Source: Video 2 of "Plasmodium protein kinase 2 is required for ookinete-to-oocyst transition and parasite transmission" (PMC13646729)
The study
The authors tag PK2 with GFP to see where it is in the parasite's life cycle. They also make a conditional knockdown line, pk2ptd, in which the pk2 gene is driven by the ama1 promoter, and compare it with a control line (WT GFP) in the stages that live in the mosquito. One of these is the ookinete, the motile stage that crosses the mosquito midgut wall.

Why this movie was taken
It is the pk2ptd example from the ookinete motility assay; Video 1 is the WT GFP control. Blood from infected mice was cultured for 24 h, mixed 1:1 with Matrigel, sealed under a coverslip, left to set for 30 min and filmed with a 63× objective. Single panel, transmitted light (DIC), no fluorescent marker shown. The printed clock (min:s) runs from 00:00 to 09:55; 120 frames, so about 5 s apart. No scale bar. The genotype is not printed in the frames; it is taken from the file number and caption.

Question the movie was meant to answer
How does a pk2ptd ookinete behave in Matrigel over about 10 min?

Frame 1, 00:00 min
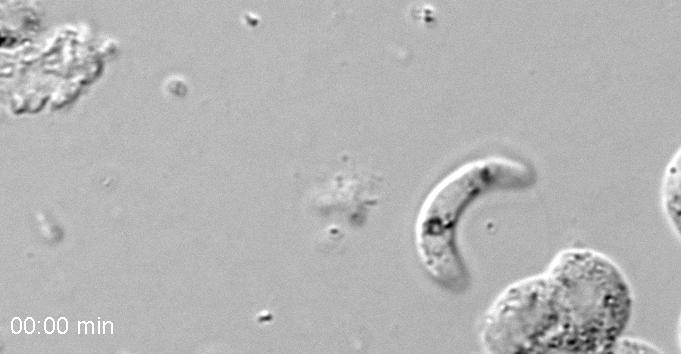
The cell under test is an ookinete, the motile form into which a fertilised *Plasmodium* zygote develops, and here it has completed that change of shape: it is a smooth, slender crescent with two tapered ends. In ookinetes generally, a pellicle of plasma membrane, inner membrane complex and subpellicular microtubules holds this curve. The dark granules inside are probably haemozoin, pigment left from digesting haemoglobin in the blood stage. The large granular cells nearby are probably host white blood cells carried over from the culture.

Ookinetes normally glide without cilia or pseudopods. Myosin A, anchored in the inner membrane complex, drives short actin filaments rearward; these are coupled to secreted adhesins such as CTRP, so the cell advances apical end first, often along a corkscrew path in Matrigel. cGMP and calcium signalling through PKG and CDPK3 supports this, and in the mosquito it carries the parasite across the midgut wall.

The ama1 promoter is strong in blood-stage schizonts and expected to be weak in ookinetes, so this parasite should be short of PK2. The assay asks whether it can still glide. At time zero the cell looks intact and well formed, so any motility defect need not reflect failed shaping. One frame cannot show movement or identify the apical end.

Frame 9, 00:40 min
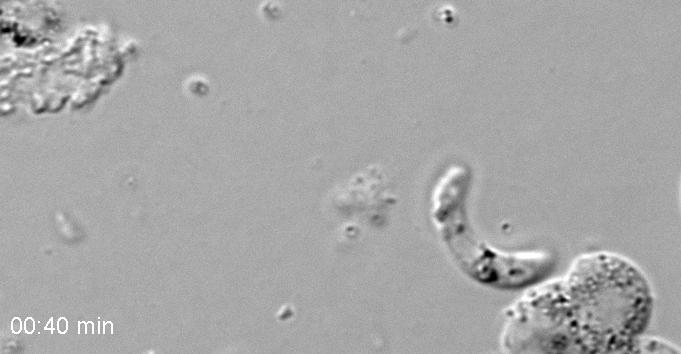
The pk2ptd ookinete is gliding. It slides along its own curve by a little over a third of a body length in 40 s, with one end leading toward the host cells and the other following, so the crescent turns about 80° around its concave side. The body advances slowly for most of the first 30 s, about doubles its step between 00:30 and 00:35, then eases only partly. The whole field also jumps once in that 5 s, by about a tenth of a body length, but host cells and debris jump together and otherwise stay still; relative to them the parasite's large step remains, which argues for self-propulsion rather than flow in the gel.

The leading end is therefore probably apical. The pigment clusters keep their order and distances along the body, so the pellicle seems to travel as a unit, as expected if myosin A pulls adhesins rearward and the fixed curvature bends the path. A corkscrew seen in projection could look the same.

The leading end is now beside a host cell, with no sign of entry. The gliding motor clearly works in this parasite; whether low PK2 weakens it, or residual PK2 is enough, needs more time and the control.

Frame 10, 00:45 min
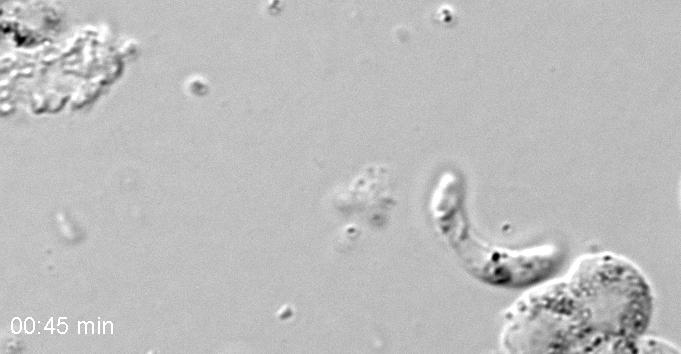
The pk2ptd ookinete keeps gliding along its own arc, so the motor has not stalled after the larger move before 00:40. The leading end advances and curves past the edge of the host cell, the trailing end follows along the body's path, and the main pigment clusters are carried forward at unchanged distances from the tips. The small particle inside the crescent and the host cell outline stay almost fixed, so the parasite is again propelling itself. The step is roughly a twentieth of a body length in 5 s, too short an interval to give a mean speed.

The front skirts the host cell without visibly indenting it, which suggests that the fixed curvature of the pellicle, more than this neighbour, sets the path. The pigment also changes its arrangement, as it would if the cell rolled during corkscrew gliding, but the host cell's granules change appearance too, so a focus shift could explain part of it.

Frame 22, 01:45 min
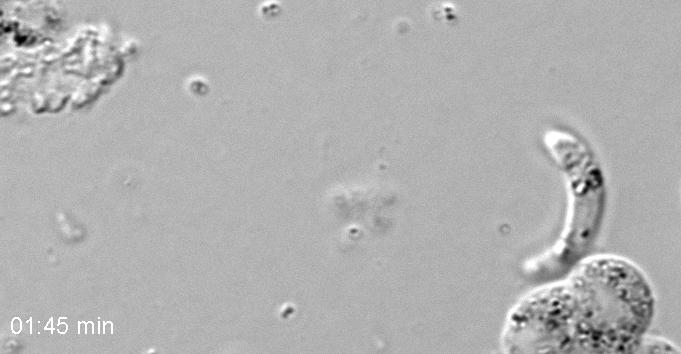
The pk2ptd ookinete sustains directed gliding, its body advancing about 0.7 of its length in a minute while the crescent turns nearly 120° around its concave side. The same end leads throughout and the rear follows close to the path of the body, with no reversal. Progress is uneven: it is slowest around 01:05-01:15, as the convex flank passes the host cell, then fastest over the next 20 s, before easing again. Brief drag or changing adhesion there could explain this, but so could normal variation in the motor.

The main pigment cluster keeps about the same distance behind the front, supporting transport of the body as a unit. Its rearrangement and the brief blurring of the cell suggest rolling or tilting, although focus also changes. The rear now looks more sharply bent, possibly flexing or tilted out of plane.

The host cell keeps its outline, with no sign of invasion. Low PK2, if achieved here, has not abolished motility; a modest speed defect needs the control.

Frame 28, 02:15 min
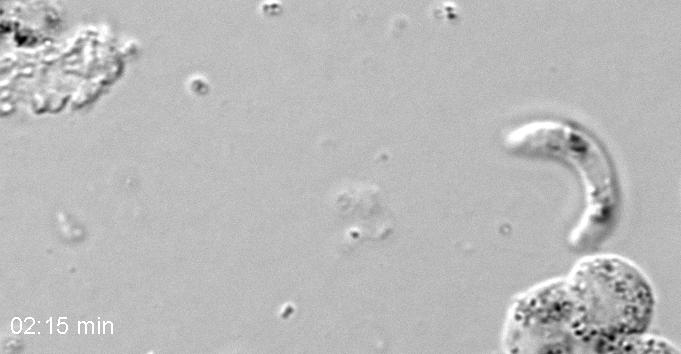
The pk2ptd ookinete keeps gliding with the same end in front, and its rear now clears the host cell. The front curls over the top of the arc while the rear draws up behind it, turning the crescent about 40° more. The front covers only about a quarter of a body length in these 30 s, slower than its average over the previous minute, with small steps until about 02:05 and larger ones afterwards. The motor therefore seems to vary its output rather than run down.

The rear separates without visibly tugging the host cell, so there is no sign of firm attachment or invasion. The sharp rear bend at 01:45 has smoothed into an even curve, so it was temporary, either flexing or tilt. The forward pigment stays roughly the same distance behind the tip but shifts toward the convex side, while a rear patch darkens. This is probably rolling about the long axis, as in corkscrew gliding, though changing focus could contribute.

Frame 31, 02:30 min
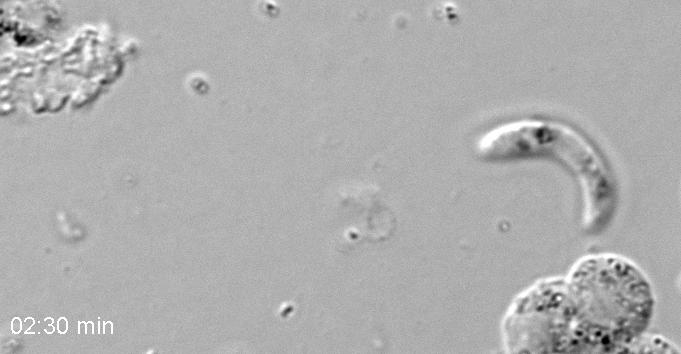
The pk2ptd ookinete keeps gliding in the same direction and now moves into open gel, its rear drawing further from the host cell with no tether or indentation. The gel itself therefore gives the motor enough traction. The front advances about 0.15 of a body length in 15 s, with its largest step between 02:20 and 02:25. That is similar to the preceding half minute and still slower than the minute before it.

The crescent turns roughly 20° more and opens slightly, its ends moving about a tenth further apart. The pellicle may be flexing, or the cell may be rolling so that its curve is seen more obliquely, as corkscrew gliding would produce. The main pigment clusters keep nearly the same distances from their nearest ends while a second forward patch darkens, which fits rolling or a focus change better than internal streaming.

The host cell's granules rearrange within a stable outline, probably jostling inside it, so their changes are weaker evidence for a focus shift than I suggested at 00:45.

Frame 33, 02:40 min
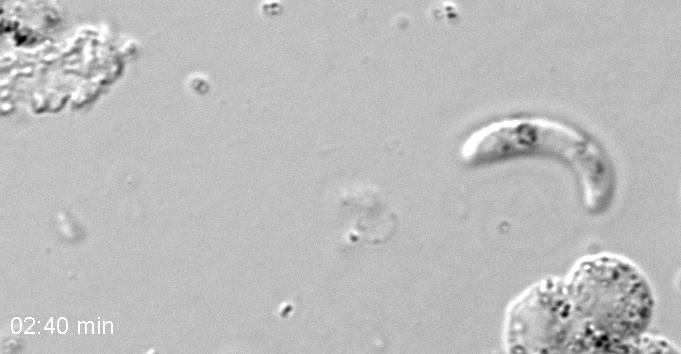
The pk2ptd ookinete glides on at a nearly steady pace through open gel, its motor still supplying thrust without any cell to push against. The front advances about a tenth of a body length in 10 s, in two similar steps, close to the average rate of the preceding 15 s. The rear moves less in the first 5 s and more in the second, so it briefly lags and catches up, perhaps because adhesions there release unevenly.

The crescent turns roughly 15° more around its concave side, while its ends stay about equally far apart. The slight opening at 02:30 has therefore not continued. The pigment clusters keep their distances from the nearest ends, but the forward one changes from a compact clump to a ring-like group. That fits slow rolling of the whole cell better than cytoplasmic streaming, though a small focus change or local granule jostling remains possible.

The small particle inside the arc barely moves, so the displacement is still the parasite's own.

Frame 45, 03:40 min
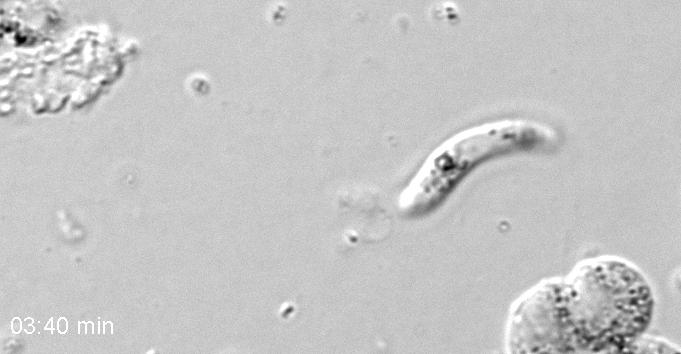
The pk2ptd ookinete glides on with the same end leading, but its motion now looks clearly three-dimensional. The rear tip blurs from about 02:50 while the front and nearby particles stay sharp, and the crescent opens, its ends finishing about a quarter farther apart. The rear has probably tilted out of the focal plane as the cell rolled, so we see the curve more obliquely. This strengthens the case for corkscrew gliding over flat circling, though some pellicle flexing could add to the opening.

The body advances a little under half its length in the minute, roughly two-thirds of the rate of the minute before 01:45. It slows until about 03:20 and then creeps on at a nearly steady low rate. In the last 10 s only the tip takes larger steps, because it swings away from its old arc and straightens the path. The new tip movement is therefore mostly a change of direction; the motor or its adhesions fluctuate but do not fail.

The forward pigment keeps its distance from the tip while its granules rearrange, as rolling would produce. The front now nears a faint remnant, possibly a red-cell ghost, without visibly deforming it.

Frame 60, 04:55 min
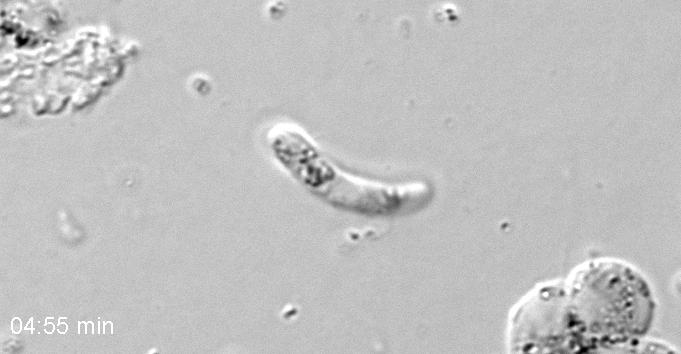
The pk2ptd ookinete now reverses its bend: concave toward the host cells at 03:40, it passes through a shallow S by 03:50 and is concave the opposite way by 04:05. A stiff planar crescent cannot flip like this in one plane, so the cell has probably rolled roughly half a turn about its long axis, the strongest sign so far of corkscrew gliding. The new bend appears at the front while the rear keeps the old one. P. berghei ookinetes have a left-handed corkscrew body shape (PMC4286792), and a rigid twisted body would pass through such an S as it rolled; flexing of the pellicle could look similar.

The same end still leads, but its path now curves the other way. My 00:45 reading, that fixed curvature sets the path, therefore needs roll orientation added. The body advances about 0.8 of its length in 75 s, fastest between 03:50 and 04:10, then slows progressively. From about 04:40 the front turns broad and straightens while the rear keeps the new bend, so the front has already rolled or tilted further.

The pigment clusters keep their distances from the tips, as in transport of a whole cell. The parasite passes across the faint remnant, covering part of it and apparently flattening its ring.

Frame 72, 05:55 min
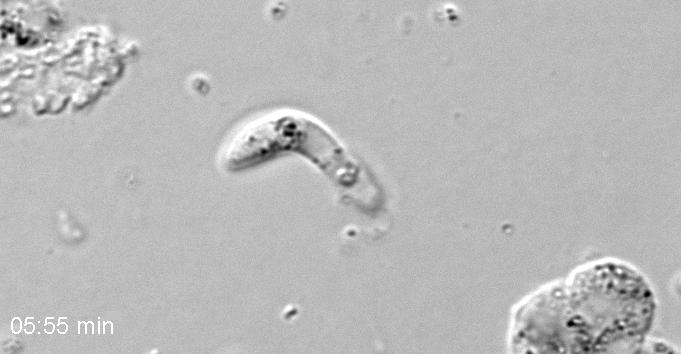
The pk2ptd ookinete rolls through a second bend reversal, restoring the curve it had at 03:40. Its front, already straight, bends back by 05:05, the body forms an S around 05:15-05:25, and most of it arches the original way by 05:45. Two opposite flips about 80 s apart probably complete one full turn about the long axis, which makes corkscrew gliding much more likely than a single flex. The front again changes first, as a rolling body with a corkscrew twist would show, though pellicle bending may contribute.

The same end leads, but the body advances only about 0.3 of its length in this minute, roughly half the preceding average, in small steps. This flip is also slower than the first, as expected if one motor drives both rolling and advance.

The main pigment cluster crosses to the convex side while staying roughly the same distance behind the front, and the rear granules come into sharp focus although the rear tip itself remains blurred. Both fit rolling with the rear still tilted. The motor is still working, though slowly.

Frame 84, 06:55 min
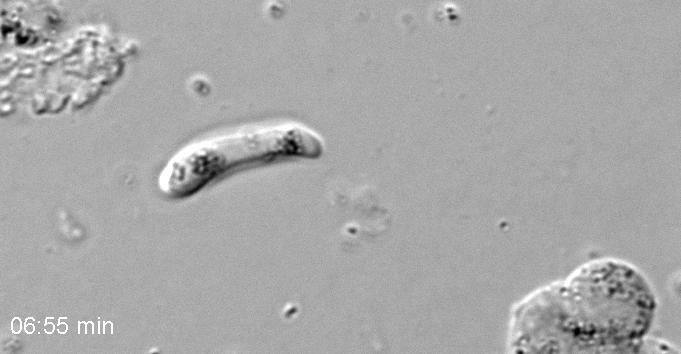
The pk2ptd ookinete completes its second roll and then its advance fades. The front covers a little over a third of a body length in this minute, about a third of it in the first 10 s, with very small steps after 06:35. The rear, blurred at 05:55, swings up into focus by about 06:15, so the cell now probably lies flatter in the focal plane. The rear also leaves the faint remnant, which spreads out again, consistent with having been pushed aside or partly covered.

The crescent keeps its restored curve but flattens gradually. Slow rolling towards another flip would show this, as would a relaxing pellicle.

The two pigment clusters now sit nearer their tips, with a longer clear zone, perhaps containing the nucleus, between them. Changing tilt may explain this, but some pigment movement inside the cell is possible, so my constant-distance argument for whole-cell transport is weaker here.

Earlier slow phases recovered, so this could be another pause. Linking it to low PK2 needs the control.

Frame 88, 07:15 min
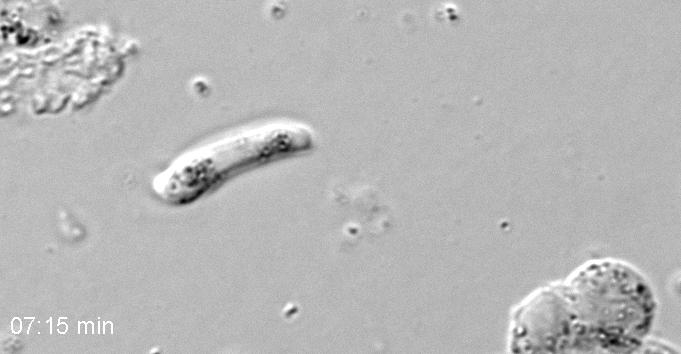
The pk2ptd ookinete is still gliding, so the fading advance at 06:55 was a slow phase and not a stop. The same end creeps forward by only about 0.05 of a body length in 20 s, in small, fairly even steps, and the rear follows while nearby particles stay put. The motor and its adhesions therefore still engage, though at less than half the previous minute's average rate.

The crescent keeps straightening: the downturned rear tip flattens, and a slight hollow appears on the convex flank just behind the front. Both earlier reversals also began at the front, so a third roll is probably starting, although local pellicle bending would look similar.

The pigment clusters hold their distances from the tips here, which favours whole-cell transport over continued streaming. Their granules rearrange from frame to frame, probably by jostling plus slow rolling. This slowness alone cannot be assigned to low PK2, because earlier slow phases recovered.

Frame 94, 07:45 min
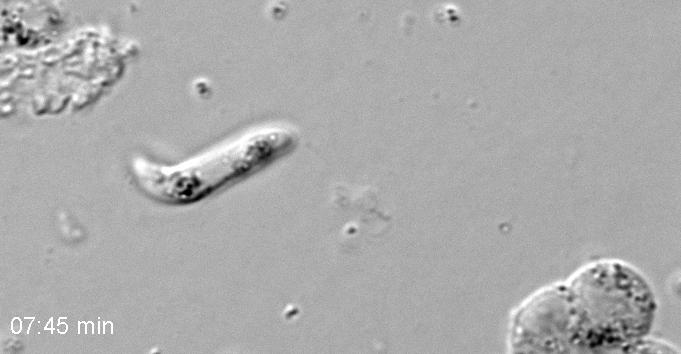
The pk2ptd ookinete bends its front the opposite way, confirming that the straightening at 07:15 was the start of another reversal. The tip moves about 0.17 of a body length in 30 s, mostly between 07:20 and 07:30 as the front hooks away from the host cells, but the body as a whole advances only about 0.1. Most of the tip's apparent gain is therefore swing into the new bend, with gliding itself only slightly faster than in the preceding 20 s.

The rear has only straightened, so the reversal is incomplete. It is again led from the front, and the sharp elbow there suggests some flexing of the pellicle as the front enters a new helical turn, although a rigid body with a corkscrew twist could show a travelling bend as it rolled.

Both pigment clusters now lie farther from their tips and closer together, undoing the 06:55 trend, while the forward one shifts toward the new convex side. Rolling and tilt explain this better than sustained streaming, though local pigment movement remains possible. The motor has not stopped, but it remains well below its pace of the first few minutes, so a gradual decline is not excluded.

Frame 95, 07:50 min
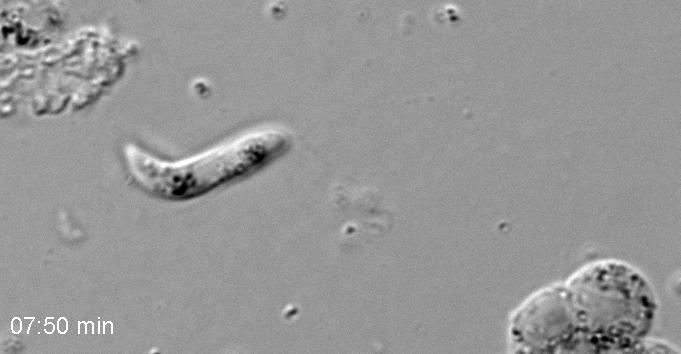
The pk2ptd ookinete drives its front further into the new turn. The tip rises and advances by just under a tenth of a body length in 5 s, but the pigment clusters and the rear move only about a third to a half as far. The tip therefore outruns the body. Since it was short, blunt and blurred and is now long and sharply pointed, it has probably swung into the focal plane as the cell rolled, so its full displacement overstates the gliding speed.

The bend hardly advances through the gel while the pigmented body slides forward, leaving a longer segment ahead of it. This is what happens when a body follows its front around a curved track. The elbow also becomes a smoother curve, so some of the sharpness I used at 07:45 to argue for pellicle flexing was probably foreshortening, though flexing is not excluded.

The rear stays nearly straight, so the reversal is still spreading backward from the front. The motor remains active.

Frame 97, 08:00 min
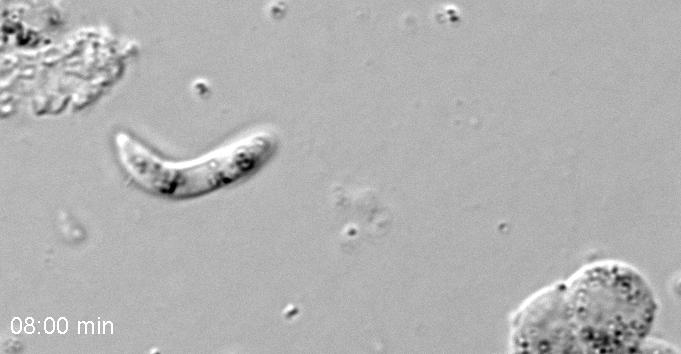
The pk2ptd ookinete carries its third bend reversal back to the rear, so the straight rear and bent front of 07:50 become one smooth crescent, concave away from the host cells as it was after 04:05. With the earlier two reversals, this probably amounts to about one and a half turns about the long axis. This reversal comes later after its predecessor than the second did, and the slow phase around 07:00 lay between them, which fits rolling and advance sharing one motor.

The front advances about 0.07 of a body length in 10 s, a little less in the second step. Unlike at 07:50, the rear keeps pace and the pigment follows, so this is true gliding of the whole cell. The bend stays nearly fixed in the gel as the body feeds through it, as on a helical track.

The rear pigment separates into a ring-like cluster and a dark patch along the convex flank, probably because rolling exposes granules at another depth, though local jostling could contribute.

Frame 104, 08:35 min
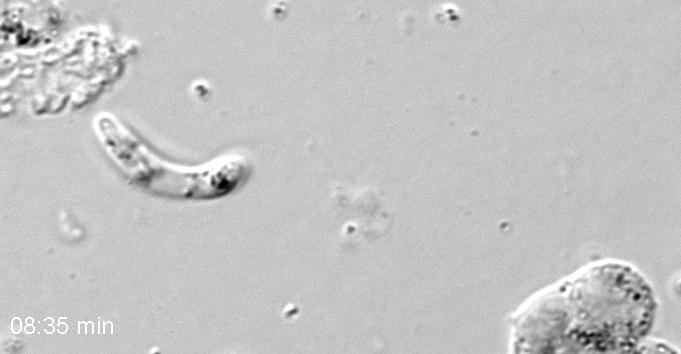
The pk2ptd ookinete keeps gliding with the same end in front, now closing on the other granular mass, probably a host cell or its remains, without touching it. The body advances about 0.15 of its length in 35 s, slowing between 08:00 and 08:10 and then picking up a little. The motor is steadier than in the creeping phase around 07:00, but it still runs at only about half its pace of the first five minutes.

The crescent turns roughly 25° around its new concave side. Its bend stays almost fixed in the gel while the body slides through, leaving a longer, straighter front arm and a short, hooked rear. Body segments therefore seem to bend and straighten as they pass, so the pellicle is probably flexible enough to follow a curved track, although rolling of a twisted body, or tilt that shortens the rear in projection, could look similar.

The forward pigment stays about the same distance behind the tip, but its dark patch fades and leaves the convex edge, while the rear granules alternate between ring and clump. Slow rolling plus local jostling fits both; there is no fourth reversal yet.

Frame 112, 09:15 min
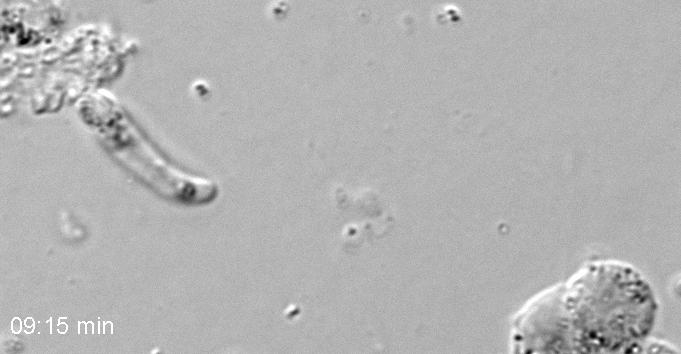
The pk2ptd ookinete glides until its front meets the granular mass, then the tip nearly stalls while the body keeps coming. The front covers about 0.13 of a body length in 40 s, most of it before 08:55, when it reaches the edge of the mass. Afterwards the rear still draws in steadily, so the motor has not stopped with the tip.

The forward pigment advances farther than the tip, the front turns broad and blunt with granules almost to its end, and the visible body shortens slightly. The front is probably tilting above or below the mass as the cell follows its corkscrew, which would shorten it in projection; compression against the obstacle is also possible. The mass barely deforms, with no sign of entry.

The rear hook unfolds, leaving a shallow crescent. This fits the body following its front past the bend, though slow rolling could also flatten the curve. The rear pigment keeps its distance from the rear tip while changing from clump to ring, again compatible with rolling.

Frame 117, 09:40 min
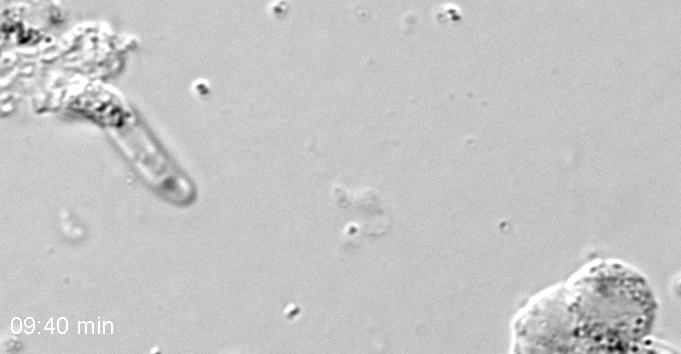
The pk2ptd ookinete pushes past its stall at the granular mass, turning its front along the mass's edge. The motor keeps driving the whole body: the rear draws in by about 0.13 of a body length in 25 s, in fairly even steps, and the forward pigment advances about as far, while a tiny particle beside the flank stays put. The tip is now lost against the mass, so its own advance cannot be measured.

The front bends the opposite way to the 09:15 crescent and the rear straightens. This is probably the start of a fourth reversal, again led from the front, as corkscrew rolling would produce. Deflection by the mass could also bend a flexible pellicle and is hard to separate here. The forward granules sharpen along the new concave side, which fits rolling or tilt.

The mass keeps its main outline, so the front seems to slide along, over or under it; overlap alone does not show entry. The tip's stall at 09:15 was therefore not motor failure.

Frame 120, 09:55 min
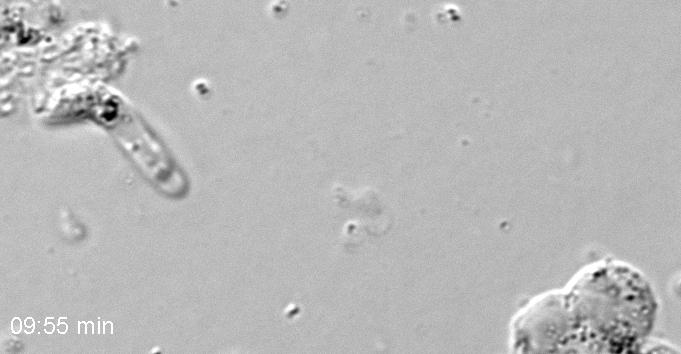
The pk2ptd ookinete is still gliding when the movie ends, its front now bent more clearly away from the mass. The rear draws in by about 0.06 of a body length in 15 s, a little slower than before 09:40. The forward pigment shifts about as far and the rear patch keeps its distance from the rear tip, so the whole cell moves.

The front's concave edge sharpens and lengthens, while forward granules gather into a compact dark cluster at the elbow. Further rolling into the fourth reversal fits, with the front coming back into focus. Because the rear is still straight, the reversal is incomplete, and deflection by the mass remains possible. No entry is visible.

Over the whole movie this cell advanced roughly four body lengths, about 0.57 per minute before 05:00 but only about half that afterwards. The mean is near 4 µm/min if it is about 10 µm long; in other work wild-type ookinetes average 5.8-10.5 µm/min in Matrigel (PMC4286792). Any PK2 shortage did not abolish gliding or rolling here. The late slowing could be waning motor output, weaker adhesion, tilt out of plane or the final obstacle, and one cell cannot say whether PK2 matters for it.

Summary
An ookinete glides by myosin A pulling actin, coupled to surface adhesins, rearward beneath the membrane. Its curved, corkscrew-twisted pellicle, known from other work (PMC4286792), helps turn this thrust into helical travel. This pk2ptd ookinete began as a well-formed crescent beside host cells (00:00). It slid along its own arc, one end always leading, so it circled and cleared the host cells by 02:15-02:30. It then crossed open gel, and its path straightened around 03:40. Its bend reversed at about 03:45-04:05, 04:50-05:45 and 07:15-08:00, probably by rolling about its long axis. Its speed fluctuated and also fell: about 0.57 body lengths per minute in the first five minutes, about half that afterwards, with a creeping phase around 06:35-07:15. From about 08:55 its tip stalled against a granular mass, but the body kept drawing in and the front turned along the mass, still moving at 09:55. I saw no backward gliding and no entry into a cell. Total advance was roughly four body lengths.

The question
This pk2ptd ookinete glided forward throughout, with slow phases but no lasting arrest, first circling and then probably corkscrewing, and more slowly in the second half. The displacement across 00:00, 02:30, 05:55, 08:00 and 09:55, relative to debris that is fixed apart from one shift of the whole field at 00:30-00:35, shows this clearly. Its mean speed was perhaps 4 µm/min, assuming a 10 µm cell, since there is no scale bar; wild-type ookinetes in other Matrigel studies average 5.8-10.5 µm/min (PMC4286792).

The movie answers how this cell behaved clearly, but answers what low PK2 does only partly. Any shortage here did not abolish shaping, gliding or apparent rolling. The control example does not settle it: that WT GFP ookinete lies partly out of focus and its front advances only roughly a third of its visible length in 10 min, mostly between about 04:35 and 06:15, less than this pk2ptd cell. So this pair of examples does not by itself show a motility loss in pk2ptd; a difference in speed or in the proportion of motile cells needs many cells of each line.

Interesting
1. The ookinete circled without reversing its bend until about 03:40, then reversed it three times by 08:00. It may have switched from near-planar circling, perhaps close to glass or in softer gel, to helical travel. The gaps between reversals, about 1.4 and 2.2 min, suggest 3-4.5 min per full turn, against about 1.6 min per helical loop for wild type in Matrigel (PMC4286792). The change is clear; its cause, and any link to PK2, is a guess. Three-dimensional tracking at known depths and gel stiffness in both lines would test it.

2. Each reversal began at the front and travelled to the rear, passing through an S or elbow (03:50, 05:15-05:25, 07:45). A planar rigid crescent should not do this, but a rigid body with the left-handed corkscrew shape of ookinetes (PMC4286792) could, as it rolls. Flexing of the pellicle is the alternative, and tilt can mimic either. Fast volumetric imaging of labelled membrane would separate them; IMC1h mutants, which lose this twist and glide straighter (PMC4286792, PMC3402405), should lack the travelling bend if twist causes it.

3. At the granular mass the tip stalled while the rear kept advancing, then the front turned (08:55-09:55). Thrust along the body may let a blocked ookinete steer around obstacles, perhaps useful in the midgut wall. I am unsure, because the tip may have moved out of focus. Micropillars and bead-based force mapping would test it in both lines.

